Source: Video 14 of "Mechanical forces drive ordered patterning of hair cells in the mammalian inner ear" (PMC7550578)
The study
The authors image the organ of Corti, the mammalian hearing organ, in fixed mouse cochleae and live explants, and use mechanical models and perturbations to ask how hair cells and supporting cells become arranged.

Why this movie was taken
It is a drug perturbation of tissue mechanics. A cochlear explant from an embryonic day 17.5 ZO1-EGFP mouse was filmed by confocal microscopy. Green is ZO1-EGFP, a tight-junction marker that outlines cells at their apical surface; each image is a maximum projection of a z-stack. Blebbistatin (10 µM), an inhibitor of non-muscle myosin II, was added 3 h after the movie started. Single panel; the clock (h:m) runs from 00:00 to 14:00, and 57 frames imply about 15 min per frame. A green dot is at top right in the last frame but not the first; it probably marks drug presence, but this is not explained. Scale bar probably 10 µm, as in the matching figure. At this age the authors tell the cell types apart by shape: hair cells more convex, supporting cells more concave.

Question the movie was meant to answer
What, if anything, happens to the apical surfaces of hair cells and supporting cells when non-muscle myosin II is inhibited?

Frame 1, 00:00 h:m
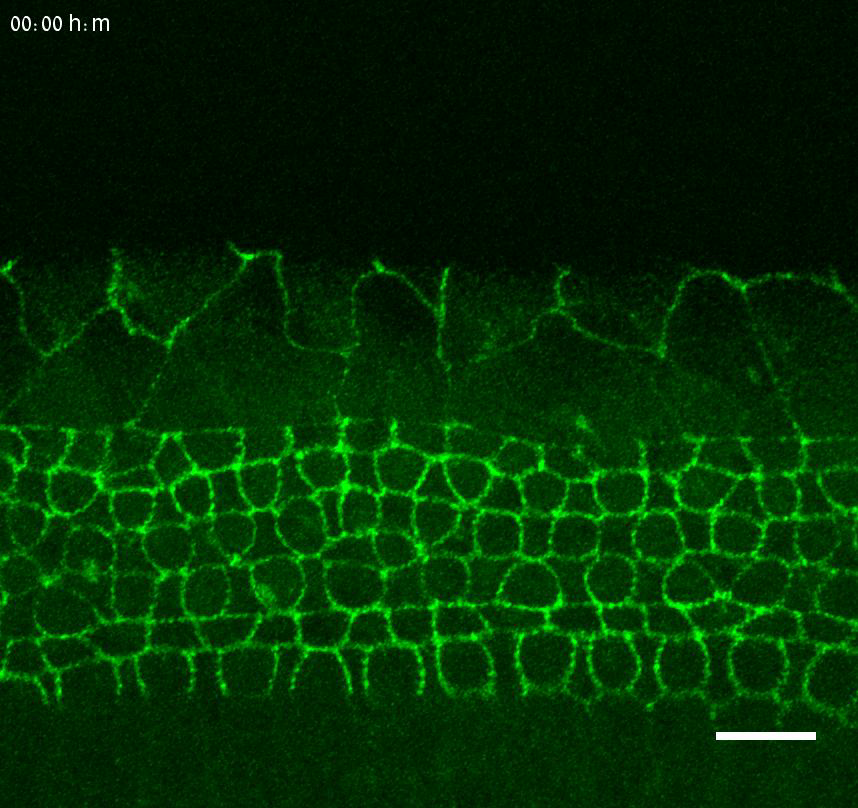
This is the apical surface of the embryonic organ of Corti, where mechanosensory hair cells are separated by supporting cells. ZO1-EGFP marks the tight junctions that seal neighbours together, so each outline is a cell's apical perimeter. From arrangement and shape, the single row of large rounded cells at one edge is probably the inner hair cells. Next to them lies a narrow band of pillar cells, then outer hair cells interleaved with Deiters' cells, three rows deep in some stretches and four in others. The very large, faintly outlined cells beyond are probably Hensen's cells and their lateral neighbours, and mark the lateral side.

In epithelia generally, non-muscle myosin II pulls on the actin belt attached to these junctions, setting junctional tension and resisting apical expansion. Adding blebbistatin at 3 h will ask how far hair cell and supporting cell surfaces depend on that contractility.

No drug is present yet, so this is the baseline. Hair cells already bulge outward while supporting cells are squeezed into concave gaps: among the outer hair cells, hair cells cover about 60% of the surface. The pillar-cell borders run nearly straight, consistent with tension along them. Patterning is advanced but incomplete, with some hair cells apparently touching. One still frame cannot show whether cells are still rearranging.

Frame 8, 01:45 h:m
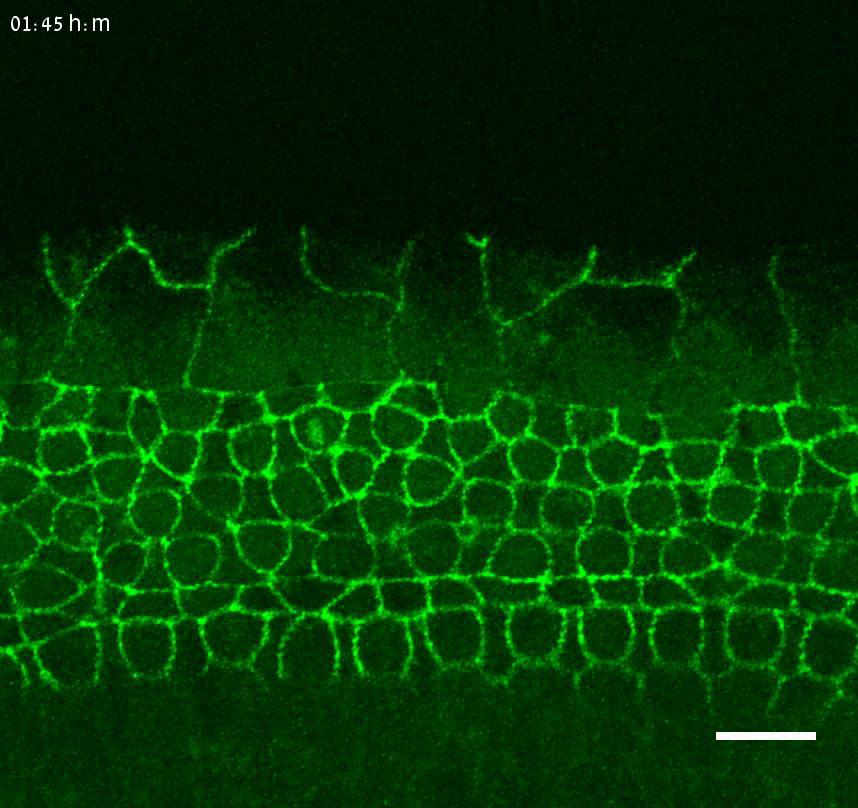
Before any drug, the epithelium is already remodelling. The large lateral cells, probably Hensen's cells, slide along the length of the organ relative to the sensory rows. On one half of the field, their borders move about 5 µm past the third-row hair cells, while the inner hair cells barely shift along that axis. This is a local shear, not just explant drift, and it is uneven: the lateral cells in the other half move much less. Its source is unseen, but probably lies in forces within the lateral cells or relaxation of the dissected tissue.

The outer rows deform gradually. Near the shear, hair cells change from round to more angular and still press against one another, and one small cell between the inner two outer rows loses a clear outline, perhaps by shrinking or leaving the focal plane. Inner hair cells keep their shape and the pillar-cell borders stay straight, consistent with sustained junctional tension there. Later sliding therefore cannot automatically be credited to blebbistatin.

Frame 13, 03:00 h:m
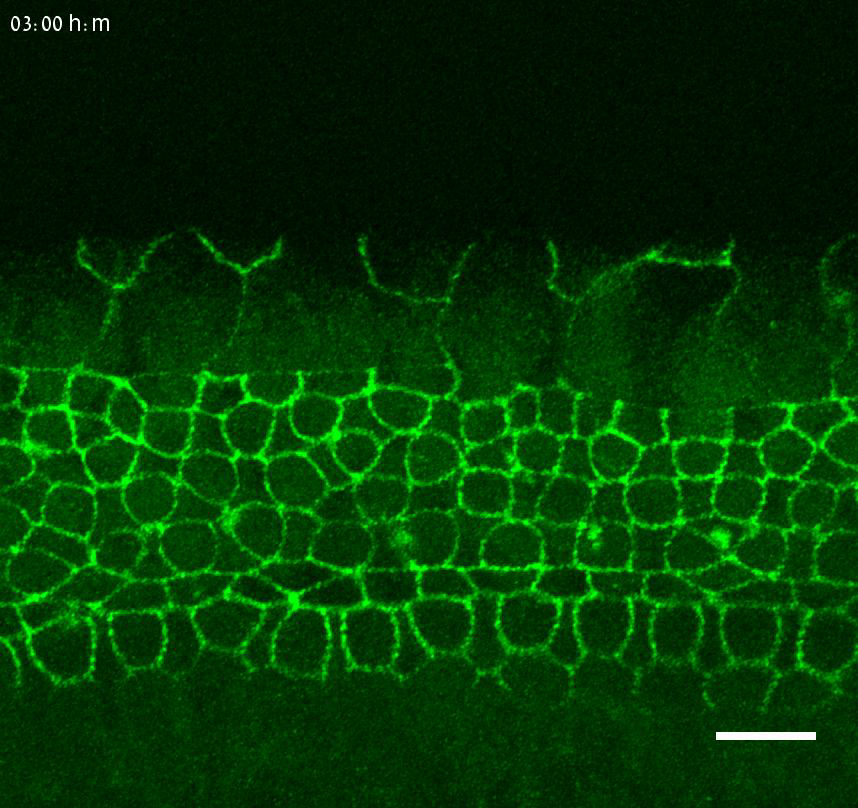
The shear beside the sensory rows is now general. The probable Hensen's cells slide along the whole visible length, including the half that lagged before. Their borders advance about 4–7 µm in 75 min, in the same direction as before, while the inner hair cells stay put or drift about 1 µm the other way. The feet of the lateral cells' junctions slip past borders of the last supporting-cell row, yet ZO1 outlines there stay largely continuous. The cells therefore probably swap contacts by remodelling tight junctions without opening the seal. What drives the sliding is still unseen.

The sensory rows hold their order and adjust mainly in shape. Near the moving boundary, a narrow oval cell in the outermost row becomes broader and more angular, and a pointed outer hair cell rounds up. Inner hair cells and the central pillar borders change little.

Blebbistatin is due only now, so all this happened with myosin II uninhibited, and this frame gives the reference for any drug effect.

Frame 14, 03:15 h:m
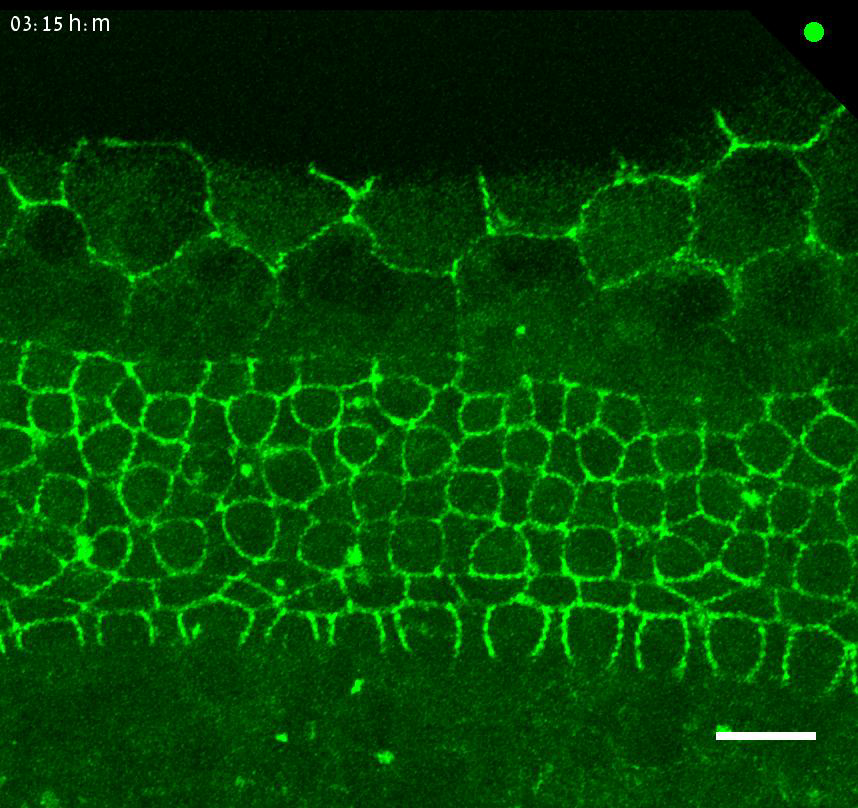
Blebbistatin is now probably on the tissue, since the marker dot has just appeared, but the sensory epithelium shows no clear response. In at most 15 minutes of exposure, the inner hair cells keep their spacing, shifting together by little more than 1 µm, and the outer rows keep their order. Hair cells remain convex, and supporting cells still fit between them without obvious expansion. Some outer hair cells look slightly squarer or rounder, within the range seen before the drug. Myosin II may already be inhibited, but junctional actin and cell shape can take longer to relax.

The lateral cells, probably Hensen's cells, now show whole polygonal outlines instead of isolated junctions, while the inner hair cells lose their medial borders. Tissue tilt or a reset imaged volume explains both better than junction assembly or loss. Several lateral junctions sit 1–3 µm further in the earlier sliding direction, but that same shift makes continued shear uncertain.

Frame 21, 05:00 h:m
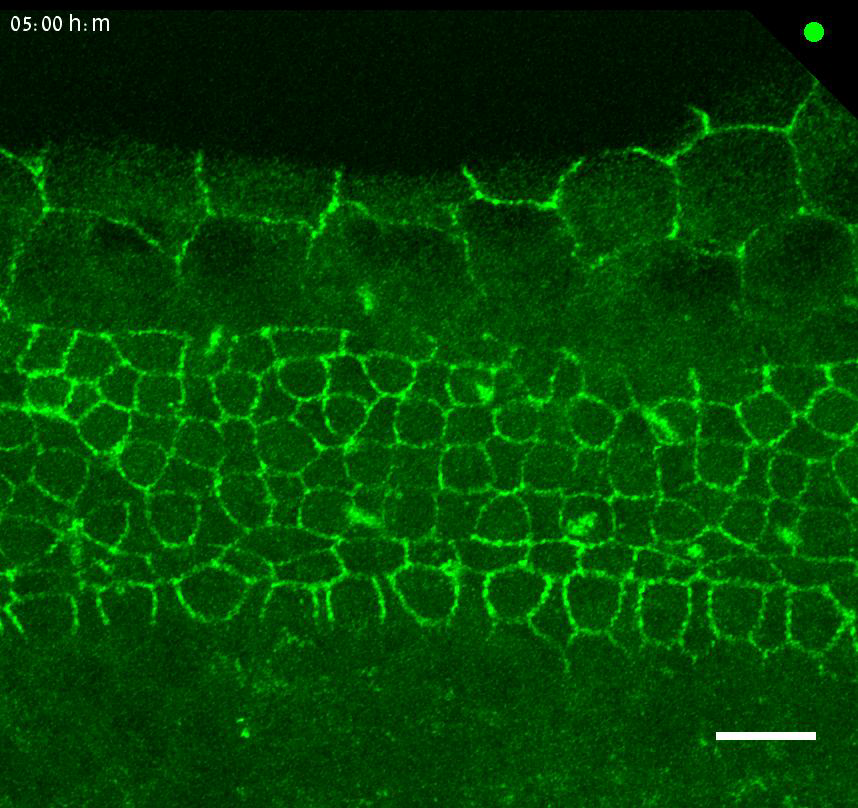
About two hours after blebbistatin was due, the hair cell mosaic still holds, so losing myosin II activity has not quickly collapsed it. Inner hair cells keep their order and spacing along the organ, and outer hair cell rows stay recognisable. Hair cells still cover just over half of the outer hair cell region, close to the value at 03:15. Several inner hair cells regain medial borders, supporting the earlier reading that they had only left the imaged volume.

The clearer change is in the large lateral cells, probably Hensen's cells. Several of their oblique junctions gradually shorten, some by about half, as inner and outer vertices shift in opposite directions along the organ. The inner ends still slip past the third-row hair cells at about 2 µm per hour, against about 3 before drug, while outer vertices fall back. Whole-cell sliding has therefore given way to distortion. Weakened contractility is one possible cause; continuing relaxation of the explant is another.

Among supporting cells, the pillar band looks slightly wider, by under 1 µm, which would fit reduced resistance to apical expansion, but tilt could produce it. Fainter ZO1 outlines in the outer rows may reflect focus or bleaching, so junction loss cannot be inferred.

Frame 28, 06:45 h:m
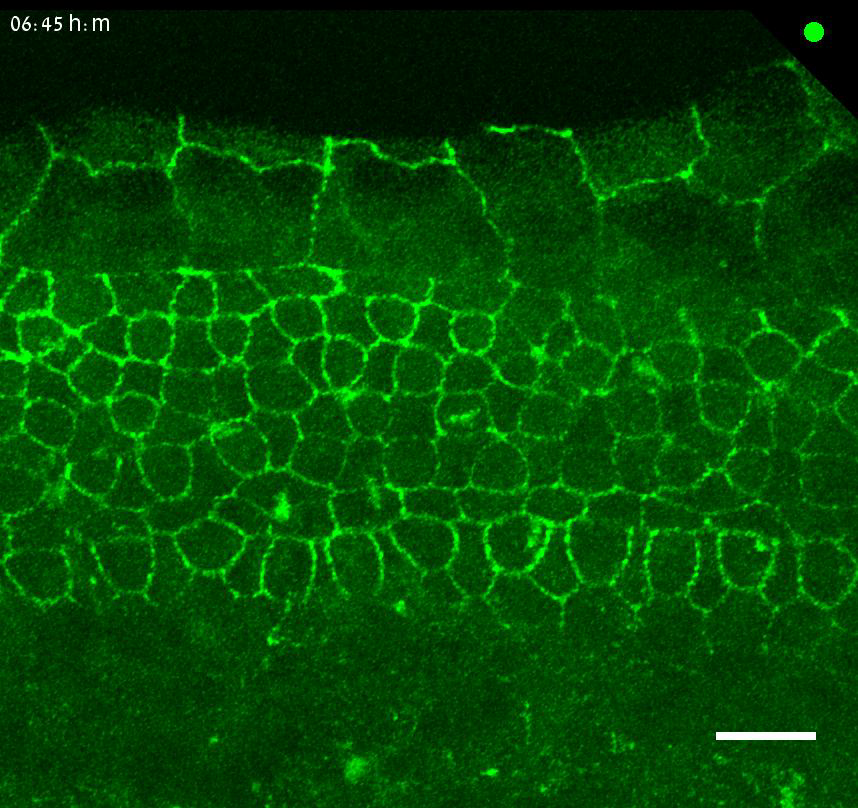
Supporting cells among the outer hair cells are now beginning to broaden. In the same patch of about two dozen hair cells, total hair cell area has hardly changed since 05:00, while the supporting cells between them have gained roughly 10–15%, so hair cells now cover about half the surface, against about 55% just after the drug was due. The trend is small but is what relaxed contractile resistance in supporting cells would give. Several outermost-row hair cells round up, inner hair cells keep their size and order, and the pillar band shows no further clear widening. Outer-row ZO1 outlines are sharper again, so their earlier fading was probably focus rather than junction loss.

Borders of the large lateral cells, probably Hensen's cells, that run along the organ were smooth two hours after the drug was due and kink from about 05:30. Slack actomyosin belts are one explanation. But one kinked border lengthens from roughly 11 to 15 µm between its vertices, another keeps its span and a third shortens by about 3 µm, so compression may contribute to some kinks, and no untreated control is visible.

Short oblique junctions between these cells keep shrinking, so some contacts approach four-way vertices. Remodelling thus continues, perhaps through residual contractility or outside stress, while the slip of junction feet past the hair cells slows.

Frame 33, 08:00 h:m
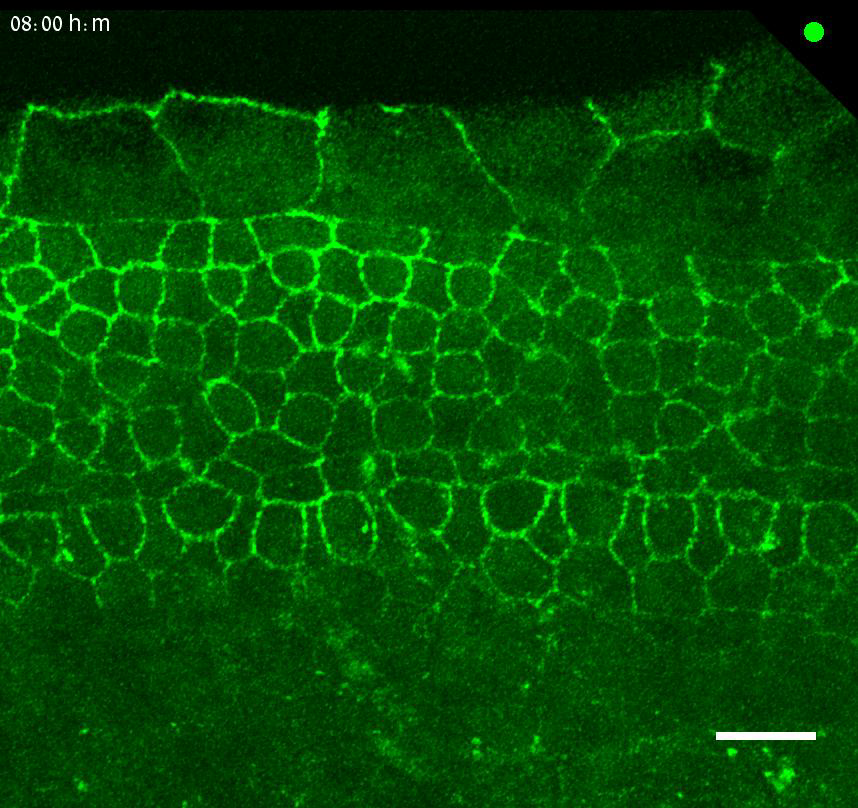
Supporting cells between the outer hair cells keep gaining apical area. In the same patch of cells they now occupy about 390 µm², up from about 325 at 06:45, while the hair cells among them hold their total area; hair cells therefore cover about 46% of the surface instead of half. Tilt would stretch both cell types together, so this change of share is better explained by supporting cells expanding, as expected if myosin II normally restrains them. The sensory band widens by 1–1.5 µm with it. The order of the mosaic is kept, and supporting cells remain interposed between rounder hair cells.

The lateral cells, probably Hensen's cells, are being stretched along the organ. Their outer vertices spread apart about the middle, roughly 2 µm each way, while the outer hair cells spread much less. The kinks at 06:45 flatten progressively, and one border straightens while its span grows slightly, so slackness was at most transient. Straightening does not prove myosin II has recovered, since passive stretch would also pull a slack junction taut.

The whole organ drifts laterally, about 4–5 µm in the outer rows and 4 µm at the inner hair cells, and more supporting cells medial to the inner hair cells come into view. Some tilting is therefore likely as well.

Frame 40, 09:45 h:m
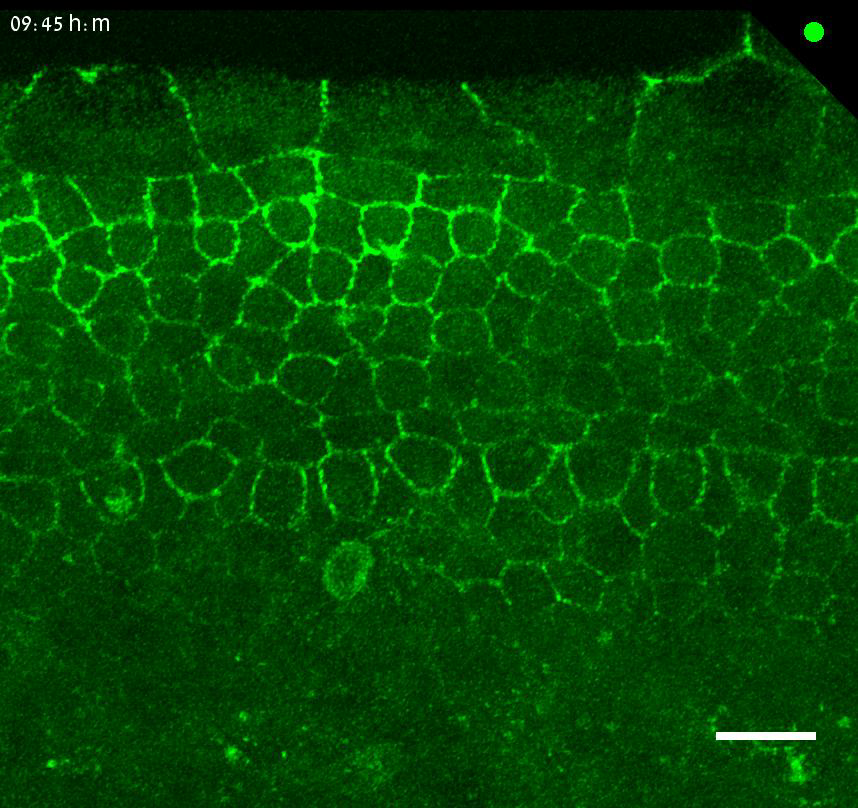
Supporting cells among the outer hair cells broaden further, more than six hours into blebbistatin. By about 09:15, the last clear view of the medial rows, they occupy roughly 440 µm² in the patch that held about 390 at 08:00, and hair cells cover about 43% of it. Most hair cells there still keep their size, so the gain is in supporting cells rather than a loss from hair cells. One second-row hair cell is an exception: it narrows from about 18 to 15 µm². A formerly oval first-row hair cell broadens and rounds, though its outline fades, probably from tilt. The pillar region widens only slightly, by under 0.5 µm.

The lateral cells, probably Hensen's cells, slide along the sensory band again. In one half of the field, the feet of their junctions advance about 3–4 µm while nearby inner hair cells move less than 1 µm; one foot makes most of its move after 09:00. That foot pulls away from the supporting-cell border it had met, while another meets such a border at a near-fourfold vertex as the roughly 3 µm contact between them shrinks. ZO1 stays largely continuous, so tight junctions are probably still exchanging contacts without opening the seal. Passive stress or residual myosin activity could drive this.

The sensory mosaic drifts laterally by 4–5 µm and keeps its order.

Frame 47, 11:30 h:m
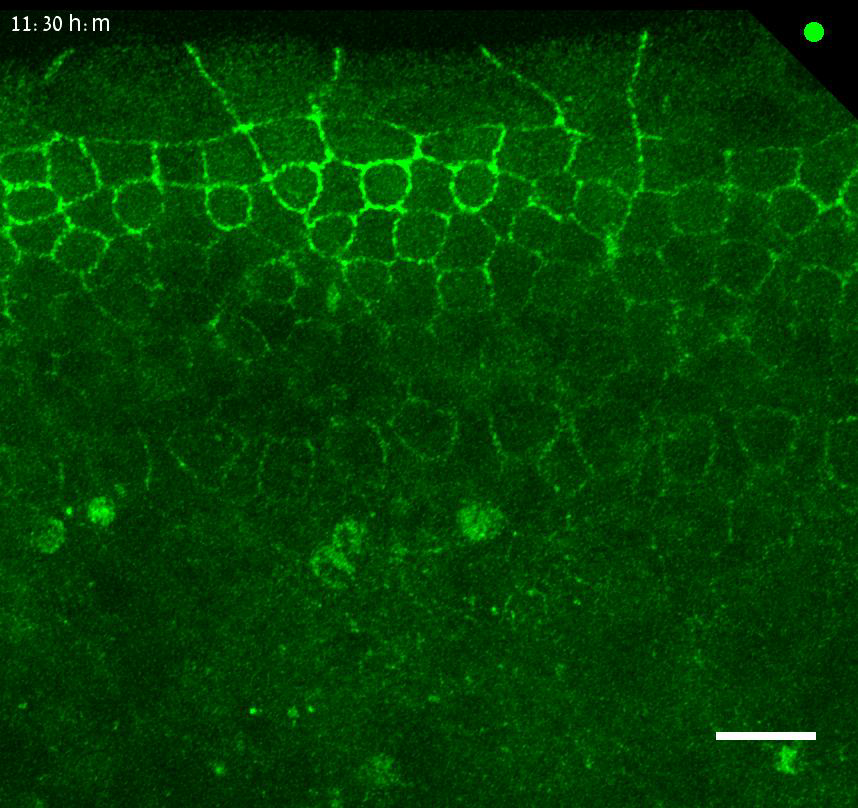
The lateral cells, probably Hensen's cells, keep trading contacts with the outermost supporting cells, now more slowly. In one half of the field, a lateral junction's foot advances about 3 µm along the organ, some 1.5–2 µm further than nearby hair cells. The roughly 2 µm contact separating it from the next supporting-cell border closes within about 45 min. The two borders then meet at a near-fourfold vertex, still unresolved at 11:30. In fly embryos, inhibiting actomyosin disrupts how such vertices resolve into new contacts [PMC4775222], so inhibition could stall it, but one vertex is weak evidence.

In the two lateral hair cell rows, the only ones sharp enough to measure, supporting cells show no further expansion over this interval, yet they keep what they gained: hair cells cover about 42% of this part, as at 09:45, against 52% just after the drug was due. The third-row hair cells stay round and about 5 µm wide. One second-row hair cell tucks about 1 µm closer to its third-row neighbour.

ZO1 outlines fade progressively toward the inner hair cells while staying sharp laterally, which suggests tilt rather than junction loss. Rounded bodies near and medial to the inner hair cells do not follow the tissue's lateral drift; they may be shed cells or fragments above the surface.

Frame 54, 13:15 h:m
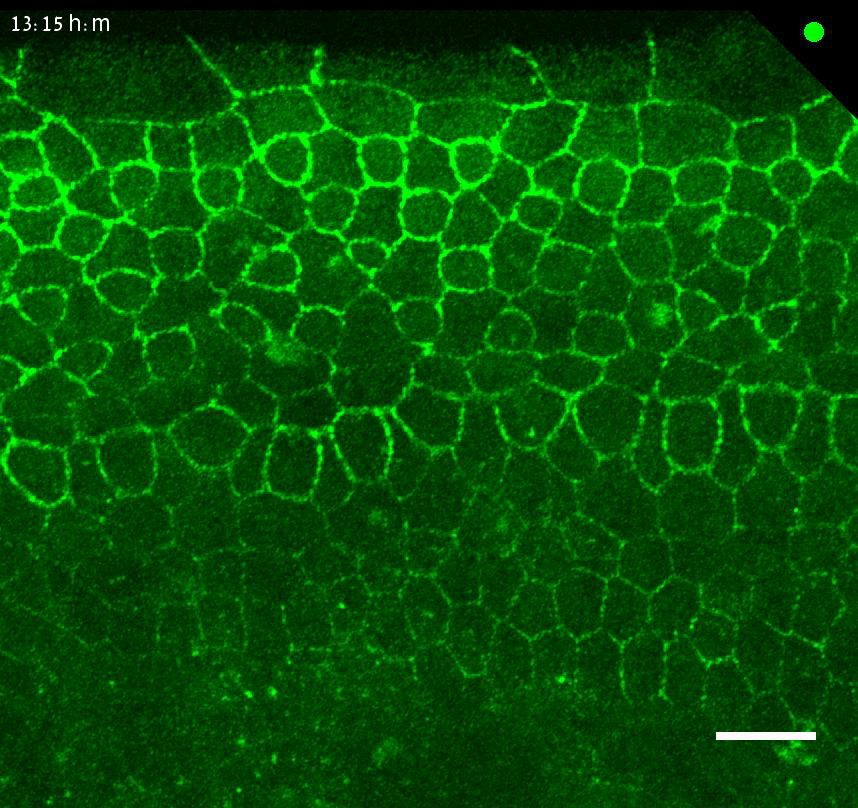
Hair cell surfaces are now shrinking as well as supporting cell surfaces growing, ten hours after blebbistatin was due. ZO1 outlines return from the lateral side toward the medial side until inner hair cells and the small cells beyond them are sharply ringed, confirming that the earlier fading was tilt or focus. With the medial rows visible again, first-row outer hair cells have a median of about 17 µm², against 23 when last clear at about 09:15, and supporting cells fill wide spaces between them. Hair cells cover only about 35% of the outer hair cell region, down from about 43%. Loss of contractile restraint in supporting cells would fit, and so would hair cell rounding. The mosaic stays sealed and ordered.

One outer hair cell, in the second row, has lost most: it starts nearly 5 µm wide, becomes a small wedge by 12:30 and ends about 4 by 3 µm, with an enlarged supporting cell medial to it. Neighbour pressure or the start of extrusion could explain this. A supporting cell about 8 by 10 µm seems to reach the inner hair cells, but faint outlines here make its extent uncertain.

Outer hair cells move about 2 µm laterally and inner hair cells about 1 µm. Laterally, one near-fourfold vertex has separated by about 1.5 µm while others persist, so inhibition has not stalled every contact exchange.

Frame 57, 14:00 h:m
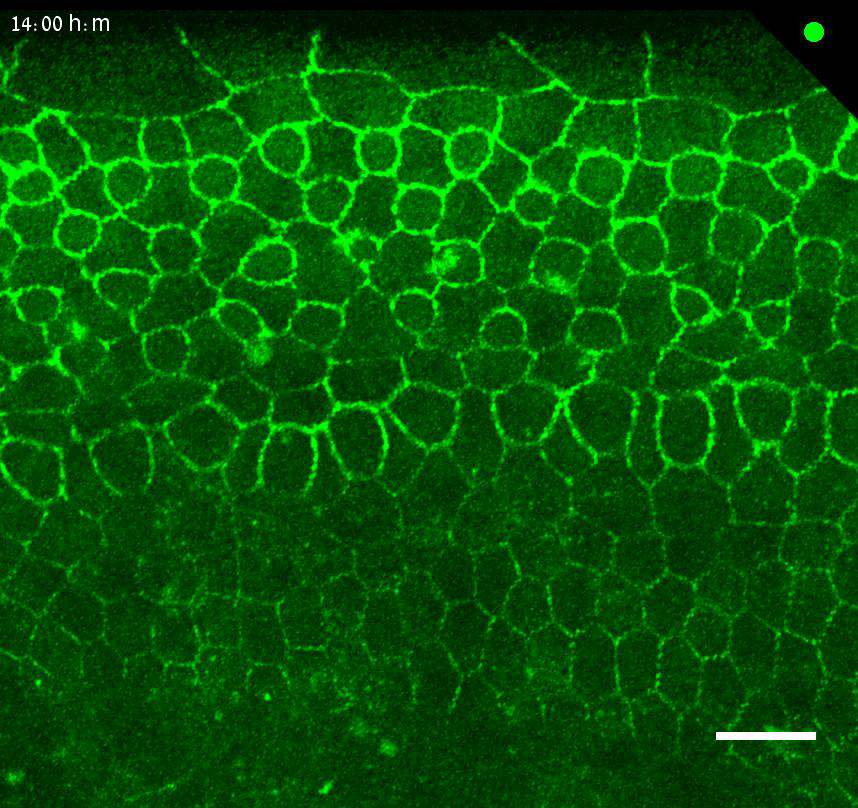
Eleven hours after blebbistatin was due, the outer hair cells stand as smaller, rounder islands among broad supporting cells. In the patch followed since 03:15, supporting cells have roughly doubled their apical area, from about 280 to 600 µm², while hair cells have lost about a fifth of theirs, so hair cells cover about 31% of it instead of about 55%. The first row shrinks most, from a median of about 24 to 14 µm²; the third row shrinks little and unevenly, and inner hair cells do not shrink. Tilt cannot enlarge one cell type while shrinking its neighbours. Over the last 45 min alone the share falls from about 35% to 31%, so the change has not levelled off. The ZO1 network stays sealed and the rows recognisable.

The 8 by 10 µm supporting cell that seemed to reach the inner hair cells is probably two cells. A ZO1 border across it appears faintly by 13:45 and is clear at 14:00, separating a pillar cell beside the inner hair cells from a smaller cell lateral to it. Refocusing explains this better than a new junction or division.

The wedge-shaped hair cell narrows to roughly 3 µm. Dense ZO1 signal beside it could be a contracted junction or overlying material; extrusion remains unproven.

Supporting cells released from myosin II tension would expand in this way, but this movie has no untreated control, so culture effects remain possible.

